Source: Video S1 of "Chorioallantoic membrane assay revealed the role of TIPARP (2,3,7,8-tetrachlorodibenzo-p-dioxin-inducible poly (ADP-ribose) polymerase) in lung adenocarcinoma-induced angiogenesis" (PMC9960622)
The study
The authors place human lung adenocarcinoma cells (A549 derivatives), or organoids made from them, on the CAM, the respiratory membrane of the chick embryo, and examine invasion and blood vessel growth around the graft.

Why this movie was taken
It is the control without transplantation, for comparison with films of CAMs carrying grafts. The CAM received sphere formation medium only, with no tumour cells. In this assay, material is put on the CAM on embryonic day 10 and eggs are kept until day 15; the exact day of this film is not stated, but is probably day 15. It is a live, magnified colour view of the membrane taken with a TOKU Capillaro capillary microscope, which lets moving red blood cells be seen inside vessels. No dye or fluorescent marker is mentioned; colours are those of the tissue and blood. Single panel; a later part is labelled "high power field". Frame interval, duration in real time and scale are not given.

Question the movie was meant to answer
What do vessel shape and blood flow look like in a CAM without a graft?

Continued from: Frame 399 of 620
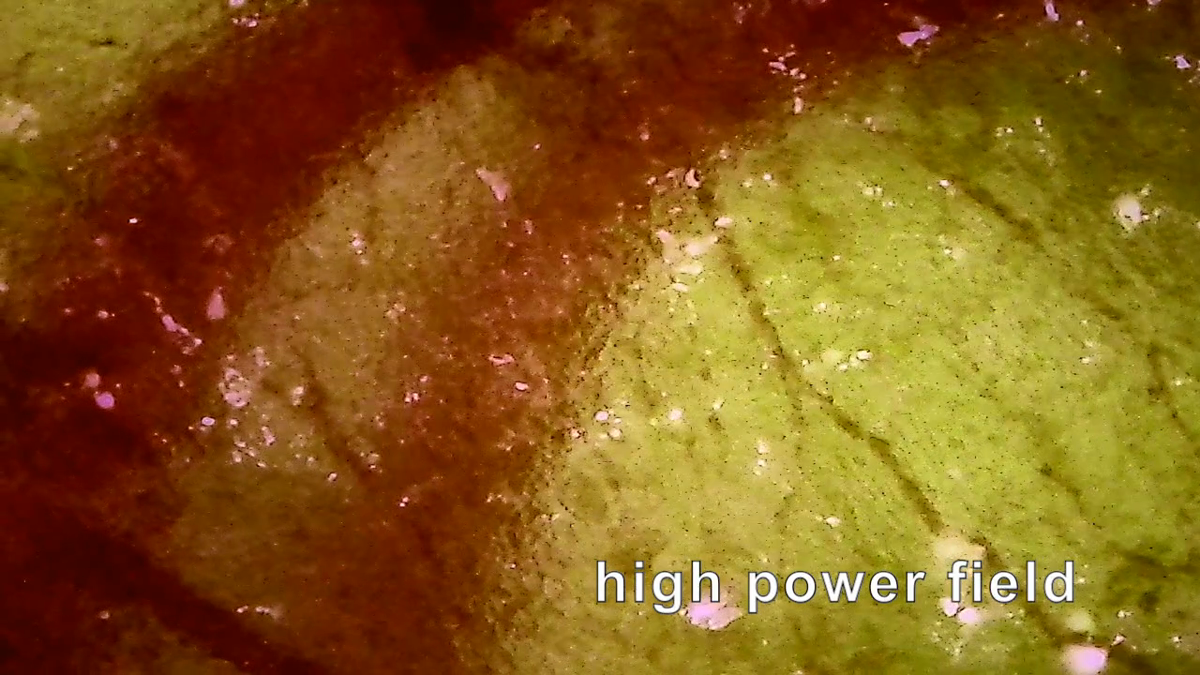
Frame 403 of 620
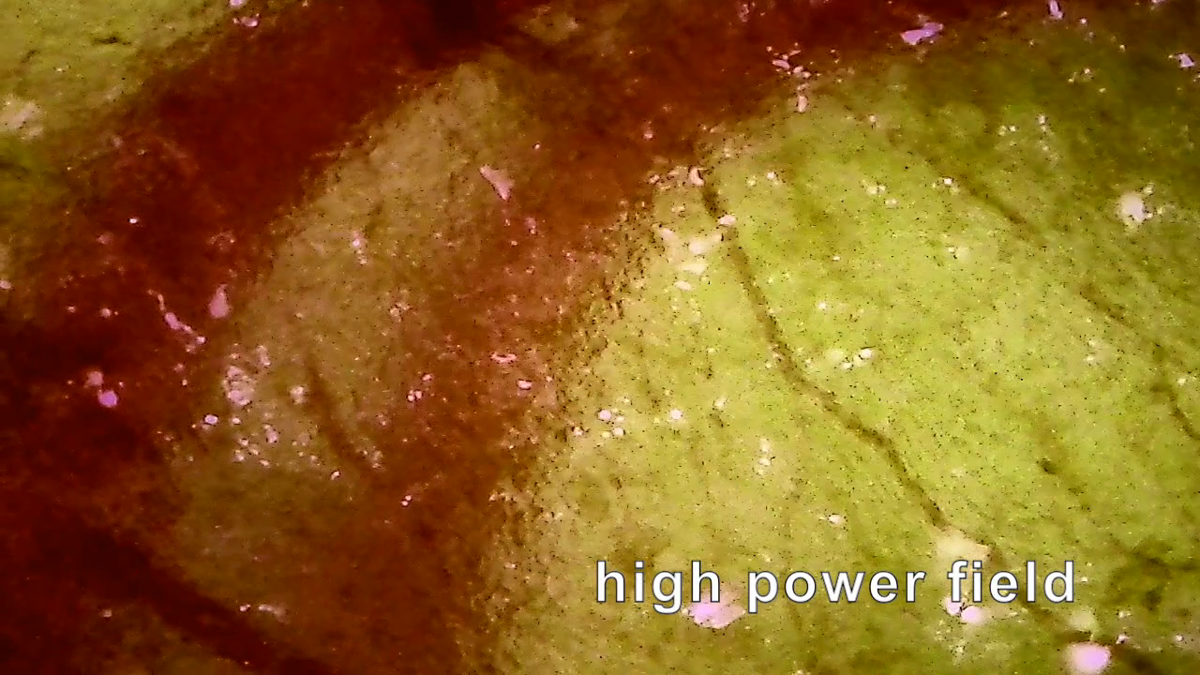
Red cells keep moving through the fine vessels, even over these few frames. In the side branch, the last faint cells of the previous train move on toward the bend, so its pallor marks a plasma gap passing and not a stopped vessel. In the pale island, cells also advance toward the darker trunk.

Red cells also redistribute within the outermost fine vessel. Its upper dark stretch first shortens and looks denser, then lengthens and thins, while the next stretch fades and returns longer and darker, leaving a pale gap between the two. These changes follow the vessel's existing course, while nearby surface specks hardly move, so passing red-cell trains are likely, but no train can be matched there and patchy focus or noise could add to the unevenness.

The central fine vessel keeps a nearly continuous column of about the same darkness. Its course and calibre barely change, which argues against dilation. It probably stays fuller because it collects from more than one source, so a gap in the side branch does not empty it. The broad trunks remain blood-filled, with no visible new leakage.

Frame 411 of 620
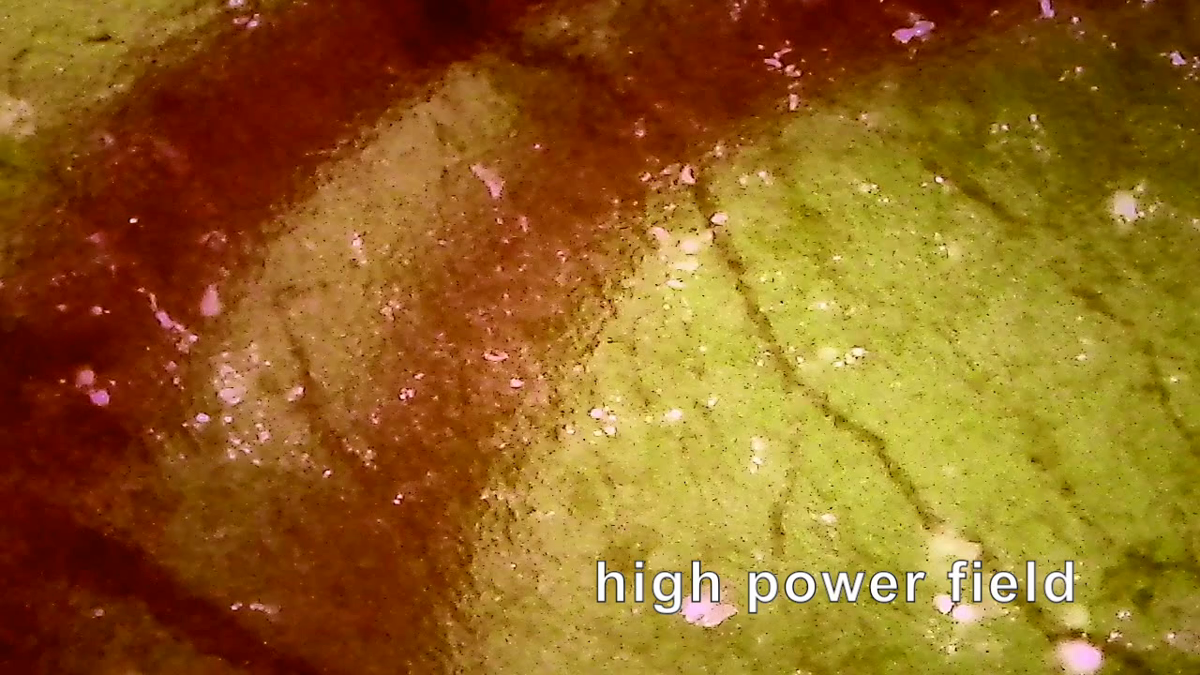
A new train of red cells enters the side branch below the central vessel's bend. The branch starts almost invisible; a dark clump then appears at its far end and moves up toward the bend from frame to frame, ending as a dark segment along the course it showed earlier. Blood therefore arrives from the tissue end and drains into the central vessel, through a channel that was there before.

A fine vessel in the pale island between the trunks also gains a longer, thinner dark column, its cells moving toward the darker trunk. The two vessels fill from separate upstream branches, so a difference in timing between them is expected. The central vessel stays nearly continuous. The outermost vessel keeps its path while its dark stretches lengthen, fade and rejoin, probably because its cells move too far per frame to be matched.

The whole field dims abruptly at the start and recovers by the end, and the island, central and outermost vessels gain contrast with it, so part of their darkening is exposure. The clump's travel in the side branch is not. The broad trunks stay blood-filled, without visible new leakage.

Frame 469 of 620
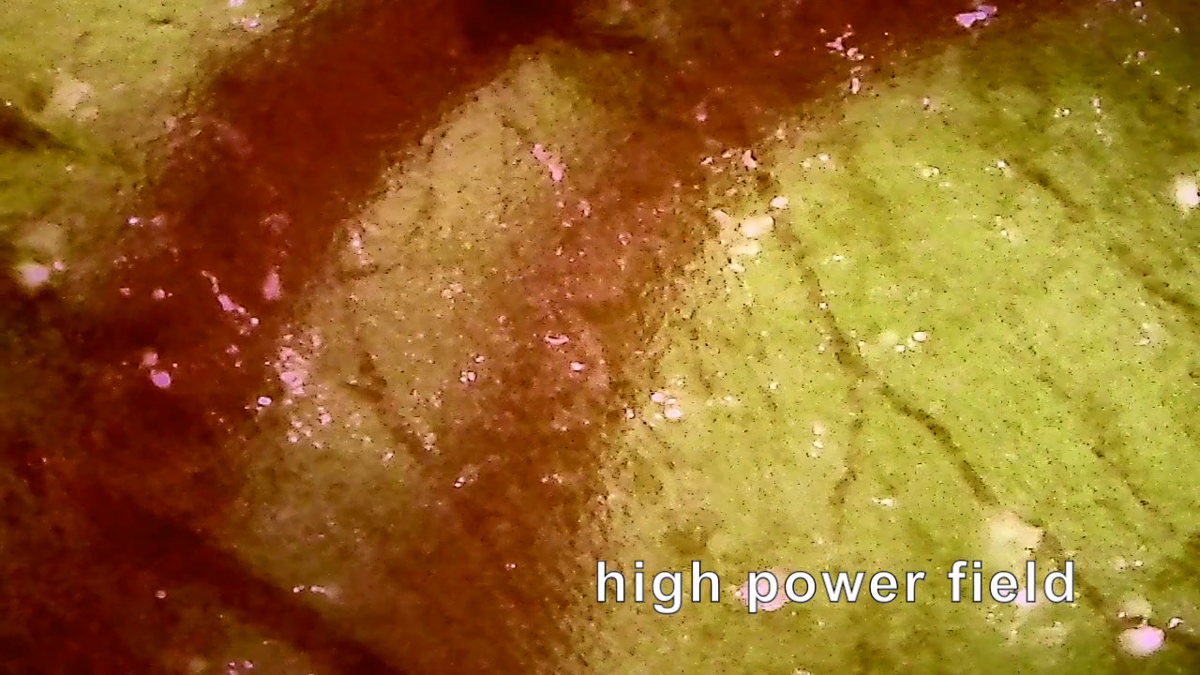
Red cells continue to reach the central vessel in bouts, and the side branch below its bend now cycles more than once. It forms a thin line, fades, fills until it can be traced up to the bend, pales again, and ends visible with a dark lower segment. Each dark segment travels from the far end toward the bend, so this branch is a tributary and its gaps arise upstream, in the small vessels that supply it. Heartbeat could contribute, but uneven frame timing in the film would mimic a pulse, so none can be claimed.

In the pale island between the trunks, the fine vessel's dark column, moving toward the darker trunk, thickens and then breaks into a short upper clump and a separate lower stretch. A short spur beside the clump is probably red cells passing along an existing twig, since sprouting would be far slower.

The central vessel stays mostly filled but pales near the broad trunk, so the blood it collects is less constant than it seemed. Vessels and surface specks drift together, indicating membrane or probe movement. The trunks stay blood-filled without visible leakage.

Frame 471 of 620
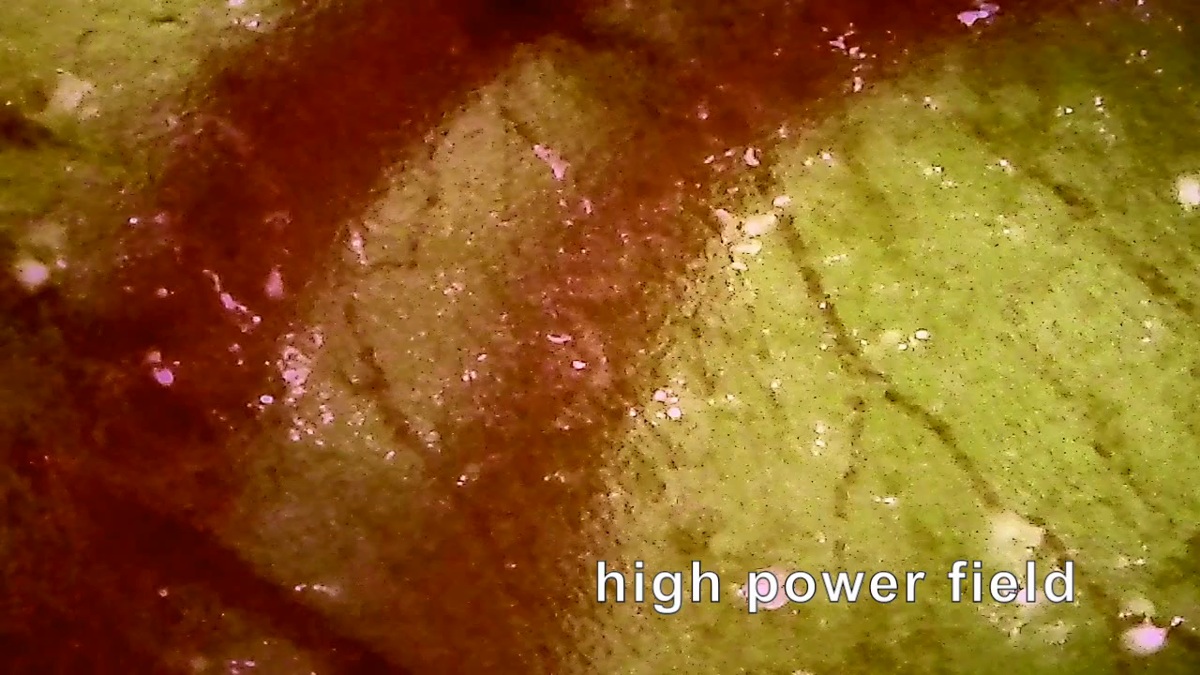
Several fine vessels darken almost together in just two frames, but much of this is probably exposure rather than blood. The whole field dims by about a tenth at this step, and the island, central and outermost vessels also gain contrast at other such dips. A shared pressure pulse is therefore not needed to explain the synchrony, although it cannot be excluded.

Some real movement of red cells remains likely. In the pale island between the trunks, the short clump and separate lower stretch give way to a nearly continuous dark column that reaches further up the vessel, and the spur beside the clump is less distinct; rejoining of separated stretches fits cells advancing toward the darker trunk. The central vessel darkens near the broad trunk by more than exposure alone would suggest, as a fresh column of cells would make it. The outermost vessel's gap narrows, and the side branch changes little.

All of this follows fixed courses and is far too fast for growth. The trunks keep their outlines, without visible leakage. Two frames are too few to read direction afresh.

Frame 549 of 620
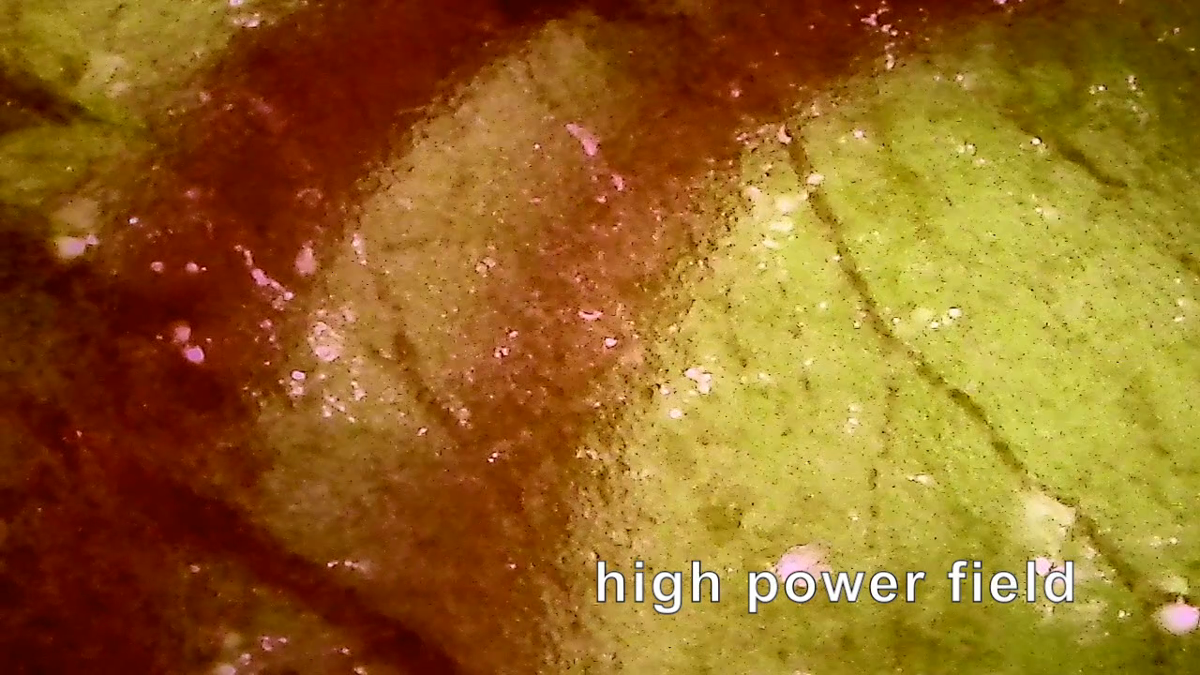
Red cells continue to enter the fine vessels in bouts, out of step between vessels. The side branch below the central vessel's bend first fills into a continuous line, pales for much of the interval, refills and then thins to a faint trace, its dark segments always travelling toward the bend. Meanwhile, the pale island's vessel, flowing toward the darker trunk at a similar pace, holds a long dark column at first but later breaks up, leaving mainly a lower stretch, and a fine vessel at the island's upper end fades. Because the two vessels carry blood from different places, a common pressure change cannot by itself set their filling. Uneven division of red cells probably happens upstream, where feeding vessels split; in microchannel networks, cells partition unevenly at diverging, not merging, branches (PMC6941945).

The central vessel keeps a nearly continuous column, ending traceable further into the broad trunk's margin. This fits the vessel passing across the trunk, as it appeared to at low power, rather than ending in it. The outermost vessel retains a short upper dark stretch while its lower course pales.

Vessels and surface specks mostly drift together, without visible sprouting or leakage.

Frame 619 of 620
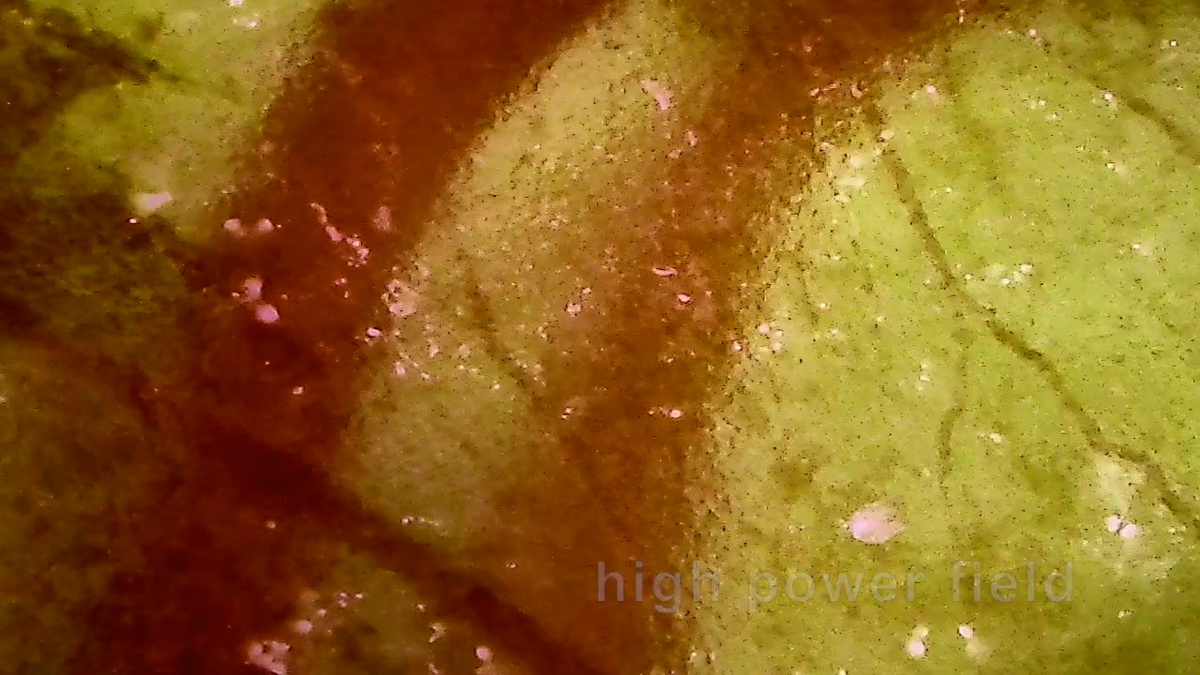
The broad trunks now slide independently of the fine vessels, suggesting that the two lie at different depths. The island vessel, the central vessel and the surface specks shift together, while the trunks surge further the same way, fall back, and surge again by the end, carrying their margins beneath specks that had lain over pale tissue. Such to-and-fro movement without clear widening fits deeper vessels displaced by the embryo or fluid below; tilt of the view could contribute through parallax. It supports the view that the central vessel passes over the trunks instead of opening into the nearest one.

The fine circulation goes on regardless. Red cells in the side branch still run toward the bend at the same pace: it fills into a line, then thins and ends with a darker lower segment. The island vessel darkens, pales and partly recovers, its cells still moving toward the darker trunk. The central vessel stays nearly continuous.

The control therefore ends with stable vessel courses, steadily directed but unevenly filled fine vessels, and no visible sprouting or leakage. Speed cannot be given in real units without scale or frame interval.

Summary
The chorioallantoic membrane is the embryo's respiratory organ. In general, the embryonic heart perfuses it through allantoic arteries, a capillary plexus and returning veins.

At low power (frames 1–319), the trunks, a small converging network and long fine vessels kept their courses and calibre, with no visible sprouting, constriction or leakage. Red-cell columns ran throughout from a fine branch up the network's lower limb to its node and along an arc toward a trunk, a draining pattern. Background shading shifted by frame 127, and by frame 205 a blurred vessel swung further than the network above it, so deeper tissue was probably displaced by the embryo or fluid.

At high power (frames 321–619), the film enlarges the two trunks below the main junction. The trunks stayed filled while fine vessels filled unevenly. Trains of red cells separated by gaps travelled along a side branch toward the central vessel, which it therefore joins as a tributary, and along the island vessel toward the darker trunk. Near-simultaneous darkening at frames 469–471 coincided with an exposure dip. By frame 619 the trunks had surged to and fro relative to the fine vessels, suggesting different depths.

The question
The movie largely answers the question for this field. Without a graft, it has smooth, broad trunks and slender, sparsely branched vessels, with no visible convergence on a focus and no obvious haemorrhage (frames 1–319). Flow is steady in direction: small vessels drain through the network toward a trunk (frames 1–319), and the side branch and island vessel keep one direction (frames 321–619), although red cells arrive in bouts. Texture on the descending trunk also moves toward the main junction, so these trunks are probably venous; the paler lower trunk is unidentified. The long fine vessels at low power, most trunks and the capillary plexus gave no readable flow. Speed in real units and heartbeat cannot be read, because scale and frame interval are missing and frame timing is uneven. One membrane cannot define normal variation, slow growth or an effect of the medium. The comparison with grafted membranes lies outside this film.

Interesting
1. The side branch delivers red cells in trains to a central vessel that stays nearly continuous (frames 321–619). Since cells move toward the bend, the gaps must arise upstream, probably where feeding vessels split; in microchannel networks uneven partitioning occurs at diverging branches (PMC6941945). I am confident of the direction, less so of the cause. High-speed imaging of labelled red cells and plasma, with an ECG, would separate partitioning from heartbeat or tone.

2. The upper trunk keeps lengthwise bands through background changes (frames 1–319). They may be unmixed streams from tributaries differing in oxygenation or haematocrit. My confidence is low, since overlapping vessels or light on a curved wall could look similar. Spectral oximetry with Doppler OCT would test this.

3. A fine vessel appears to cross both lower trunks and supply the converging network, bypassing the nearest large vessels (frames 1–319), and the trunks later slide relative to it (frames 549–619). I am moderately confident that it runs over them without joining, but flow within the crossing could not be followed and tilt could add parallax. Optical sectioning of lectin-labelled vessels, with simultaneous tracking of embryo movement, would test it.

